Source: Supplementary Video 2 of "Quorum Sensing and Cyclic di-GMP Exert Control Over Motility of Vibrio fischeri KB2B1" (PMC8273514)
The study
Vibrio fischeri is a bacterium that colonizes the light organ of the squid Euprymna scolopes, for which it needs motility. The authors compare how two wild-type squid isolates, ES114 and KB2B1, spread through soft agar, and use genetics to ask what controls this behaviour.

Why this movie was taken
It is part of the basic comparison of the two wild types. The file has no descriptive caption; from the text and file order it should show wild-type KB2B1, with no treatment. In the paper's motility assays, a 10 µl spot of log-phase culture is placed on a plate of tryptone-salt medium with magnesium, solidified with only 0.25% agar, and incubated at 28°C; the movie presumably used the same set-up. Single panel: one petri plate seen whole or nearly so, with no fluorescent marker; pale areas against the dark background are bacterial growth. The bright rim is the plate edge. Frame interval, total duration and scale are not stated.

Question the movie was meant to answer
How does the area occupied by the bacteria change over time after spotting, and what does its pattern look like?

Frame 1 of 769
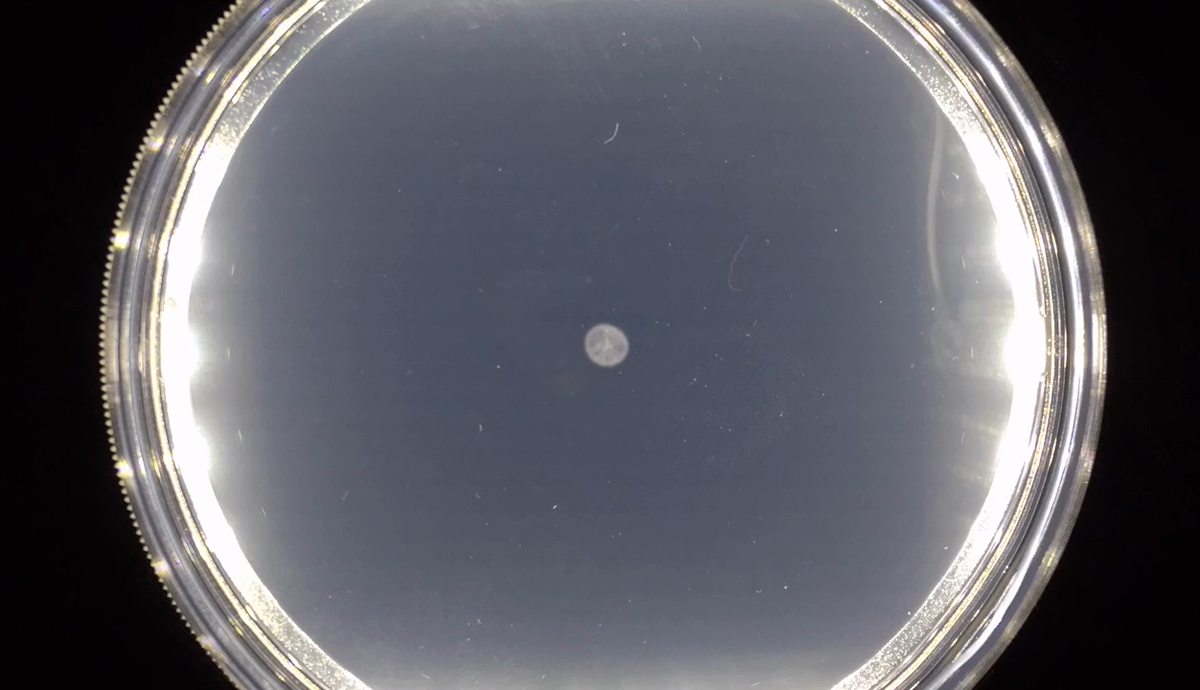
The system is a dense population of *Vibrio fischeri*, presumably the squid isolate KB2B1, placed on a nutrient gel loose enough to swim through. From other work, each cell is driven by a tuft of sheathed flagella at one pole, and magnesium promotes flagellation in this species. At 0.25% agar the water-filled pores let cells swim inside the gel. As cells eat the amino acids and other attractants in tryptone, they create gradients that their chemoreceptors read. By biasing when they change direction, they migrate outward into fresh medium, dividing as they go. In ES114, this is known to produce concentric bands, each following a different attractant. The plate therefore tests motility, chemotaxis and growth together, and will show how fast KB2B1 spreads and in what pattern.

For now the population is still confined to the inoculum: one compact, sharp-edged disc in otherwise clear agar, with no halo or migrating band around it. The contrast comes from light scattered by the crowded cells. Within the disc, paler branching streaks separate dimmer patches, so the cells are unevenly distributed. Probably they have gathered by convection or collective swimming in the liquid drop, though settling as it soaks in could also do this.

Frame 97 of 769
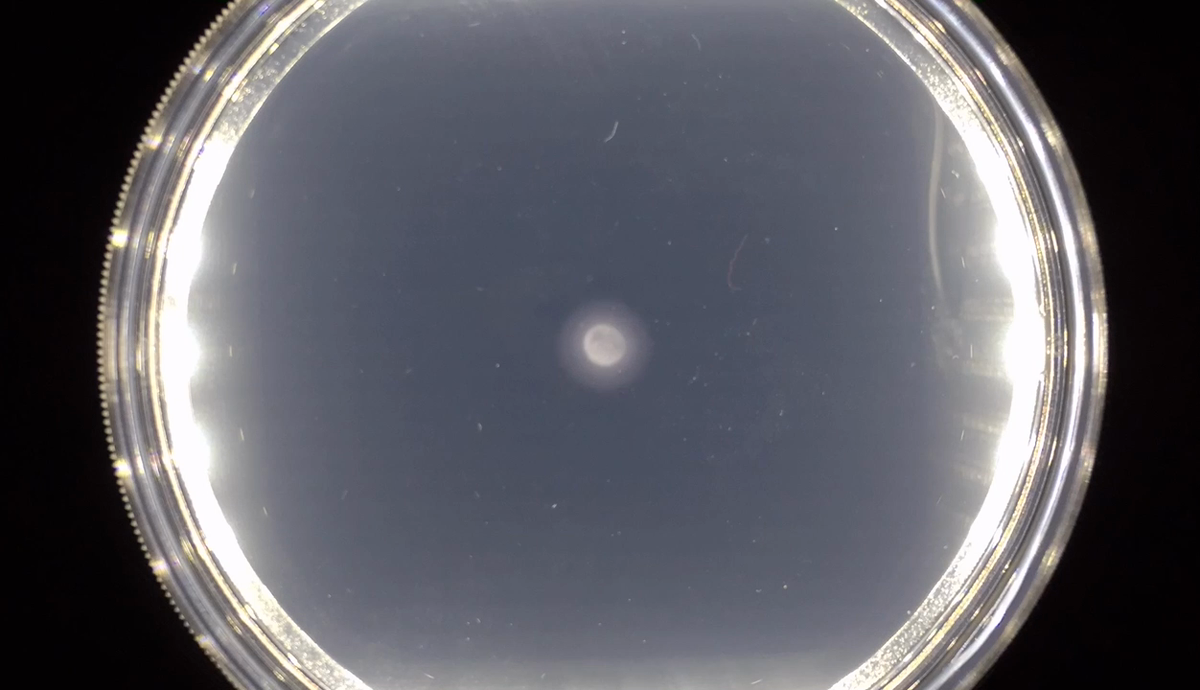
The population has moved from growing in place to spreading through the gel. The spot first dims for about twenty frames, most of all in the patches between the streaks, probably as the drop soaks in and its cells settle. The rim and streaks then become steadily paler, consistent with growth and local crowding. For nearly two-thirds of the interval the cells stay within the original spot. Some may already have been swimming outward, but too sparsely to scatter visible light. The margin then softens, and a halo quickly widens to about twice the spot's diameter.

That delayed, fairly symmetric advance fits flagellar swimming through the agar pores; a colony only dividing and pushing would probably stay more compact. The spot's rim becomes slightly less dense as the halo spreads before filling in again, as expected if cells leave it. The halo fades gradually outward with no distinct band, so cells are probably dispersing before attractant gradients are steep enough to gather them into a front.

The streaks held much the same layout until spreading began, which favours cells deposited as the drop soaked in over continuing convection. They have since blurred into a more even centre, probably through growth and mixing.

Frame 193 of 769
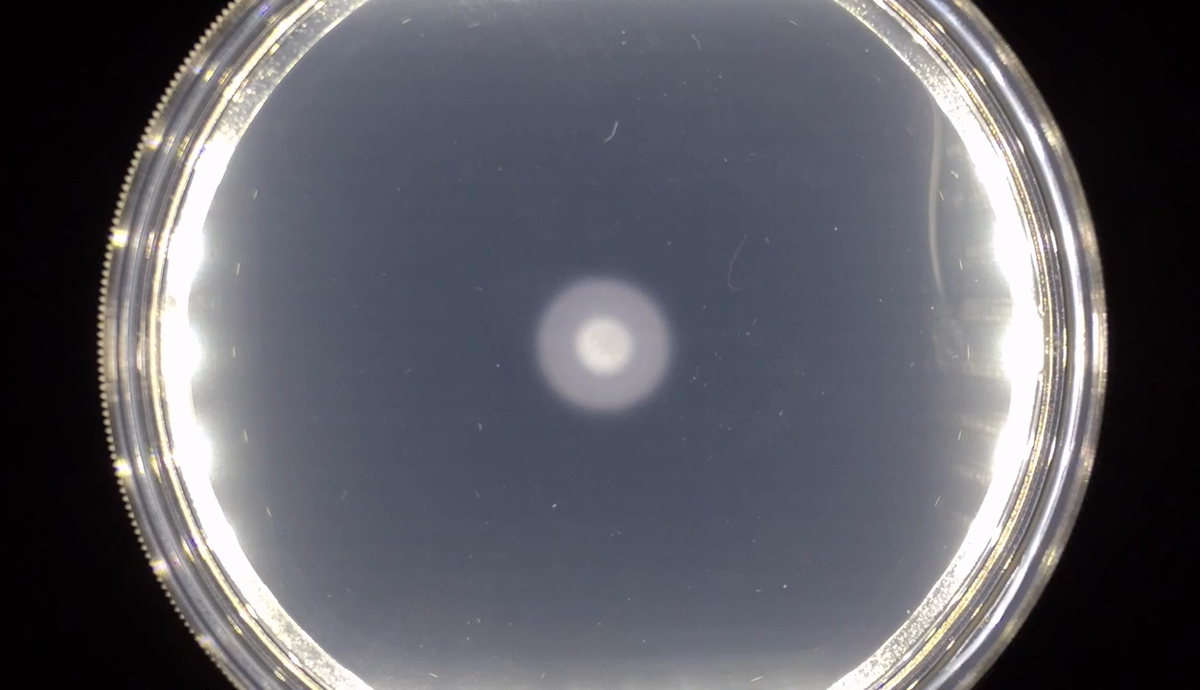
The swimming population is changing from loose dispersal into an organised expanding colony. It spreads symmetrically, fastest at first and then settling to a slower pace in the last third, and widens about 1.7-fold, so that its area nearly triples. Part of the early advance may be sparse cells at the edge multiplying until they scatter enough light to be seen. The halo that faded gradually outward has filled in to an almost even density with a much sharper margin.

Cells behind the edge are probably dividing until local nutrients or oxygen limit them, while those at the edge swim into fresh medium. The sharper margin suggests that consumption now makes attractant gradients steep enough to hold the leading cells together. Growth catching up behind randomly swimming cells could also sharpen it, so this alone does not prove chemotaxis. No separate concentric band of the kind known from ES114 has formed.

The dense centre becomes paler and widens modestly, then nearly stops while the outer edge keeps moving. Expansion is therefore led by the swimming cells, and the core probably holds crowded or less motile cells left near the inoculum.

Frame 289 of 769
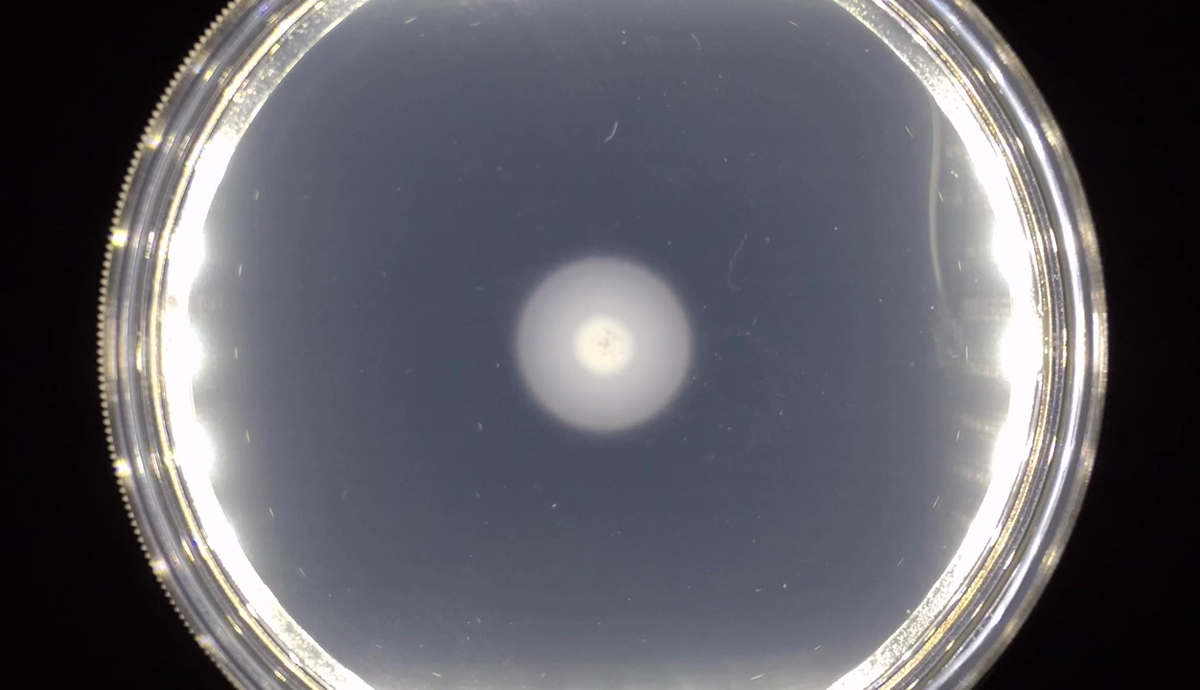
The swimming population is now a steadily travelling front that leaves a growing population behind it. The margin advances by nearly equal steps and stays circular, widening the colony about 1.3-fold and its area about 1.7-fold. Random dispersal without growth should slow with time, so this constant speed points to a front kept supplied by division, with or without chemotaxis.

Behind the edge, the once nearly even halo becomes denser, most strongly next to the core, and now grades outward. Cells there have had longest to multiply, so growth had not yet reached its limit, contrary to what my last note suggested. Cells leaking from the core could add to this. No separate concentric band has appeared.

The core gets paler but hardly widens, so its cells probably add density without driving expansion. Small dark irregularities sharpen at its middle, perhaps uneven packing or surface relief in the crowded inoculum.

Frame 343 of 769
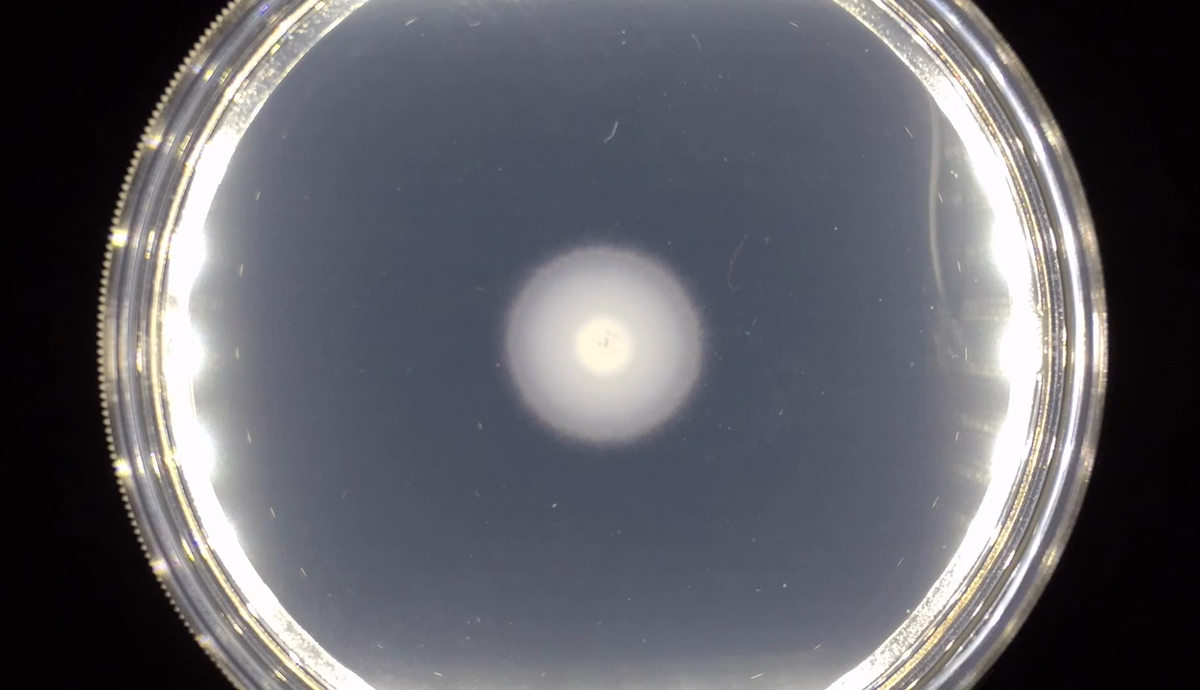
The front keeps moving at about the same speed, but the population at the edge is losing its evenness. The colony widens about 1.1-fold and gains roughly a quarter in area over this shorter interval, in small, similar steps. Division is therefore probably still supplying swimmers to the front.

In the second half, the smooth margin turns finely ragged around much of its circumference, bordered by a thin, dimmer rim. Cells there have probably begun to advance at slightly different local rates, or to gather into small clusters. Crowding, local nutrient or oxygen depletion, or some cells swimming less could cause this, and the movie cannot separate them. The raggedness is too fine and widespread to suggest a single faster mutant breaking out.

Behind the edge, cell density keeps rising and the dense zone spreads outward from the core, which grows paler without widening. Still no separate concentric band forms, so growth continues where expansion has already passed.

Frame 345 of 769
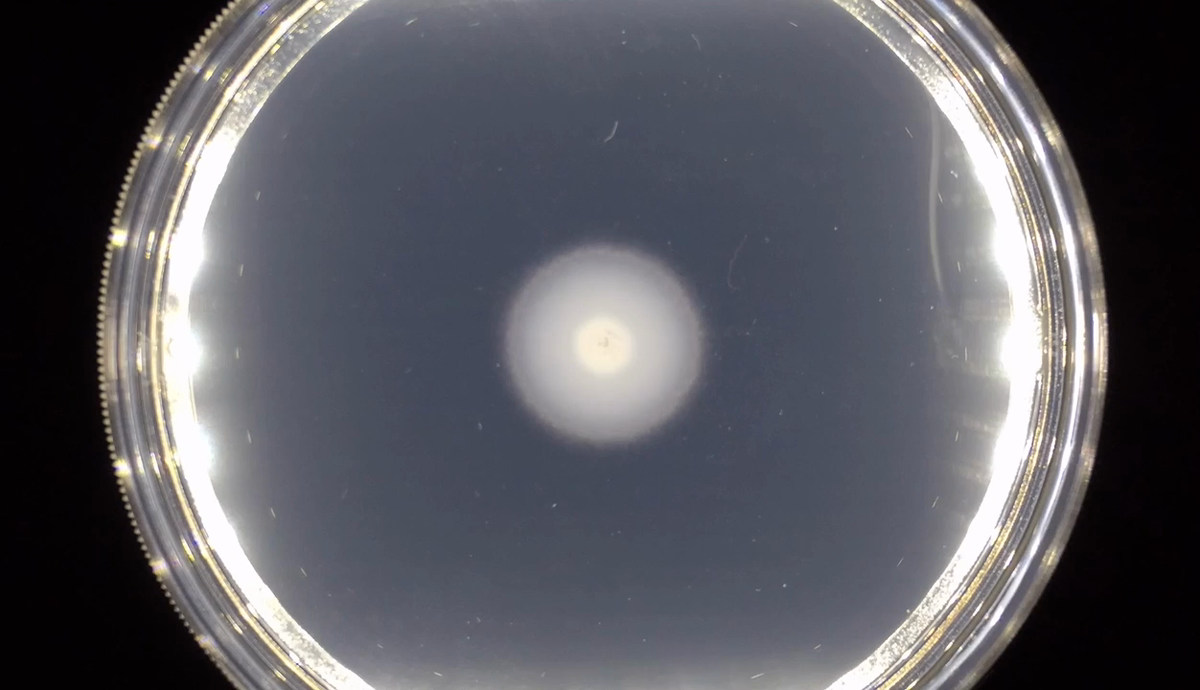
The swimming population did not visibly change over these two frames. The colony keeps the same width, its finely ragged margin and the thin, dimmer rim outside it, and the core stays the same size. At the pace of the preceding interval, the front would move too little in this time to detect, so this is no evidence that migration has paused or that cells have stopped dividing.

The colony looks slightly dimmer, but the empty agar darkens with it, so this is a shift in lighting or exposure rather than cells dying, dispersing or losing density. The slightly altered look of the core's dark irregularities probably has the same cause.

The ragged edge persists through this shift, which supports a real unevenness among the leading cells, though not any one cause for it. There is still no separate concentric band.

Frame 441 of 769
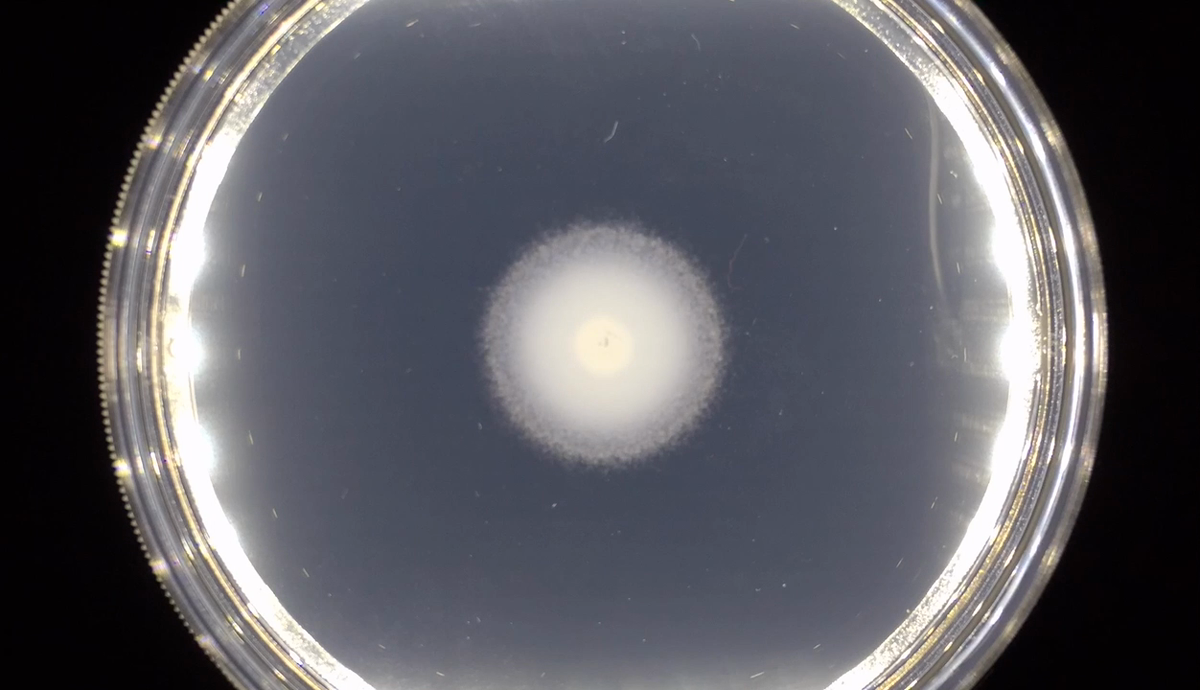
The leading population has switched from spreading as an even cloud to advancing as many small clumps. What began as a ragged margin is now a broadening mottled belt around the whole colony, with fine tufts at its edge. The belt lies roughly in ground colonised since the raggedness appeared, while the older interior stays smooth, so the change probably affects how new territory is filled rather than breaking up established growth.

Leading cells may be gathering around attractants they release, as known in *E. coli* [PMC3789734], sticking together, as KB2B1 does when it forms sticky biofilms in other media [PMC11841056], or founding local microcolonies after swimming less; the movie cannot separate these. The belt's growth weakens the idea of a merely uneven edge.

Clumping has not clearly slowed expansion: the colony widens about 1.2-fold in fairly even steps, gaining roughly two-fifths in area. Inside, density rises and the dense zone broadens, so the unwidened core stands out less, consistent with continued division behind the front. No separate smooth concentric band has formed.

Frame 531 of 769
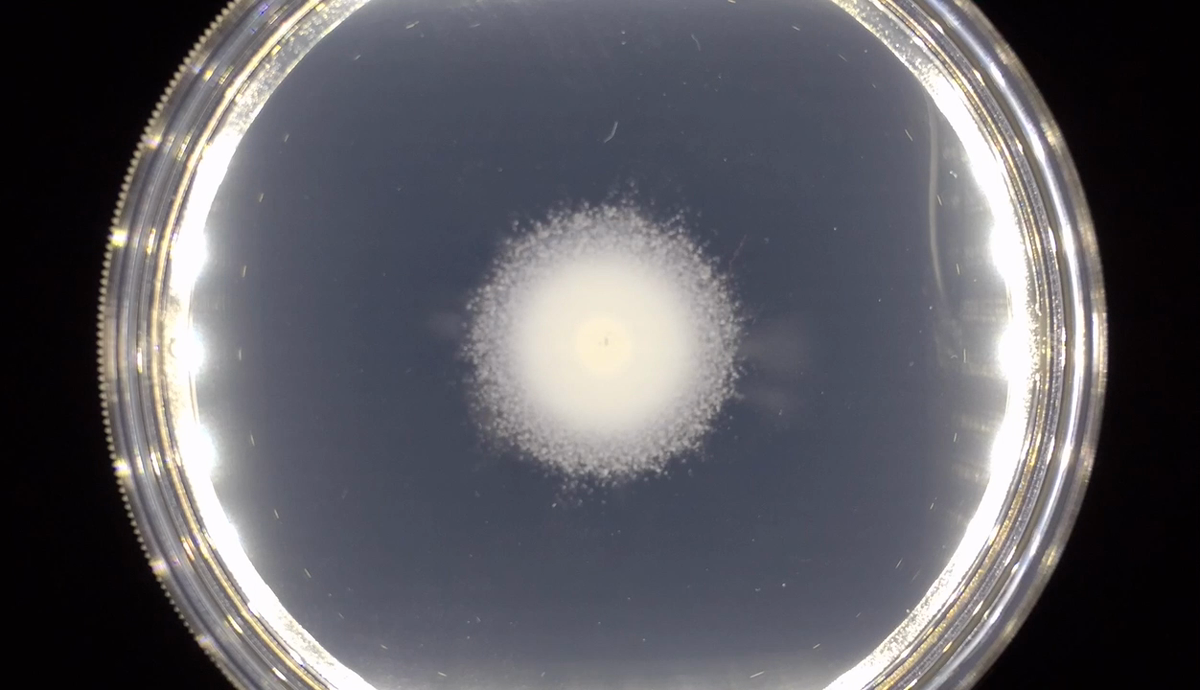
The leading population is now breaking up into separate clusters. The mottled belt has resolved into distinct dense grains with clear gaps between them, and by the end of the interval isolated grains lie just beyond the margin. The grains stay where they form and brighten, while new ones appear ahead of them. A few swimmers probably travel ahead of the main population, too sparse to see, then slow or stick and multiply into microcolonies. Stationary, detached grains favour this over a simply ragged front, though clusters gathered around released attractants can also be stationary in models [PMC3789734].

Expansion continues without a clear pause but slightly more slowly than before: the main margin widens about 1.13-fold and gains roughly a quarter in area. Behind the clusters, the smooth dense zone keeps broadening and the core blends further into it, consistent with continued division filling the inner belt.

Faint hazes emerge in the last third beyond two opposite margins, one side as a pair. They brighten steadily while the rest of the open agar does not, so they are probably sparse swimmers dividing ahead of the clusters rather than reflections. When first clear, the paired hazes already reach about half a colony radius beyond the margin, so their cells must have moved out before they could be seen.

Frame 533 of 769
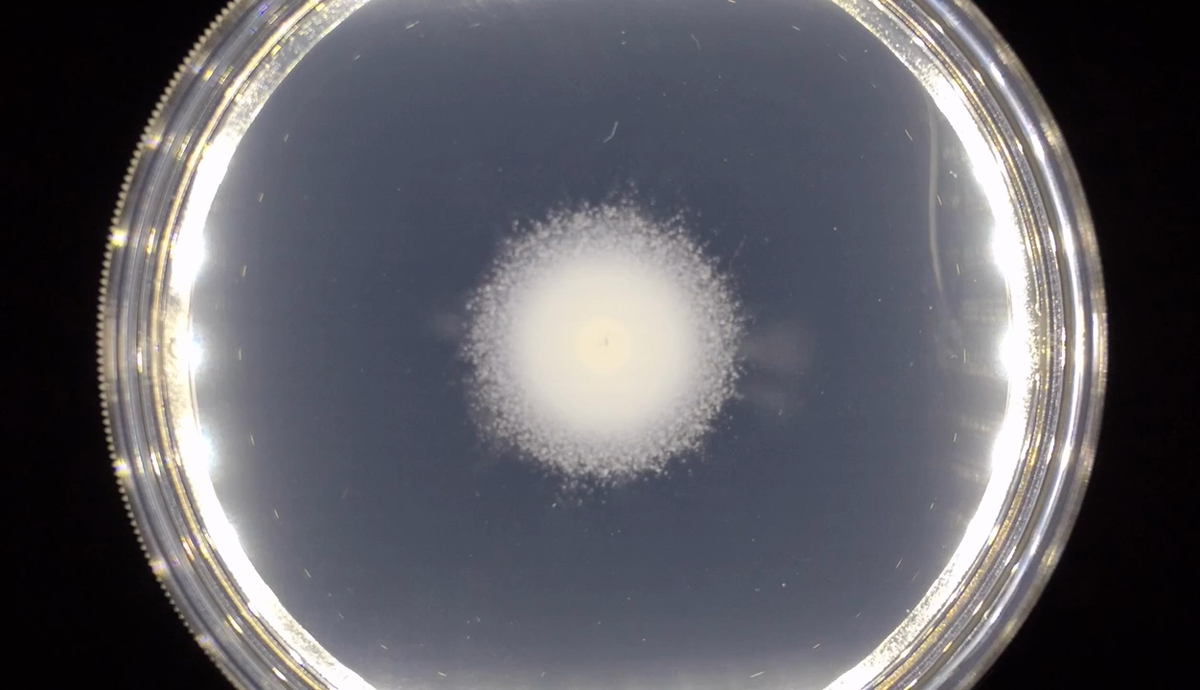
The swimming population did not visibly change over these two frames. The colony keeps its width, and the core and smooth dense zone keep their extent. At its recent pace, the front would advance too little in this time to detect, so this does not show that migration or division has paused.

The dense interior abruptly looks slightly dimmer and the glare at the plate wall shrinks, while the open agar brightens slightly. Such a compressed contrast across the whole plate is a lighting or exposure shift rather than cells dying or dispersing.

The individual clusters, including the detached ones beyond the margin, keep the same arrangement through that shift. They are therefore real local concentrations of cells that stay in place over this short time, which fits microcolonies but does not rule out swimmers held together by attractants. The faint hazes beyond the two opposite margins also keep their place and outline although the lighting changed, as sparse growth in the gel should.

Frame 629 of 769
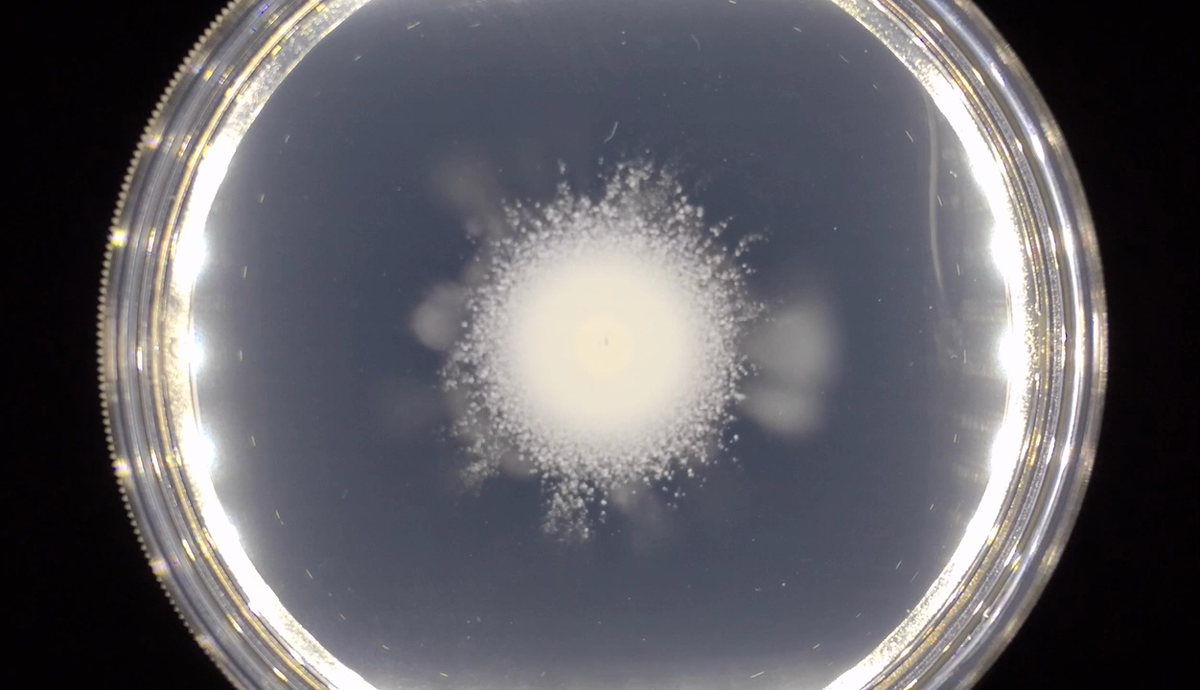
The population is splitting into two behaviours: much of the clustered edge is slowing, while a few sectors spread as smooth fans of cells. Between the tufts, the belt of grains creeps outward at roughly half its earlier pace. Individual grains stay fixed and become denser while new ones appear just ahead, which favours poorly moving, dividing microcolonies. Loose tufts push outward faster at two opposite stretches.

The hazes are now clearly growth: they become denser and widen into fans, the paired lobes first, then the opposite one. In the second half, fainter fans appear at several other stretches. Their even density resembles the early swimming halo, and they outrun the neighbouring clumped edge.

Cells in these fans have probably kept or regained efficient swimming. Separate points of origin and staggered starts suggest independent motile variants, such as suppressor mutants, though local gel differences or reversible switching could contribute. In *V. fischeri*, high cyclic-di-GMP inhibits motility [PMC8576532], and so does LitR, the regulator that accumulates through quorum sensing at high density [PMC11841056]; either could underlie the slowing, but neither is measured here.

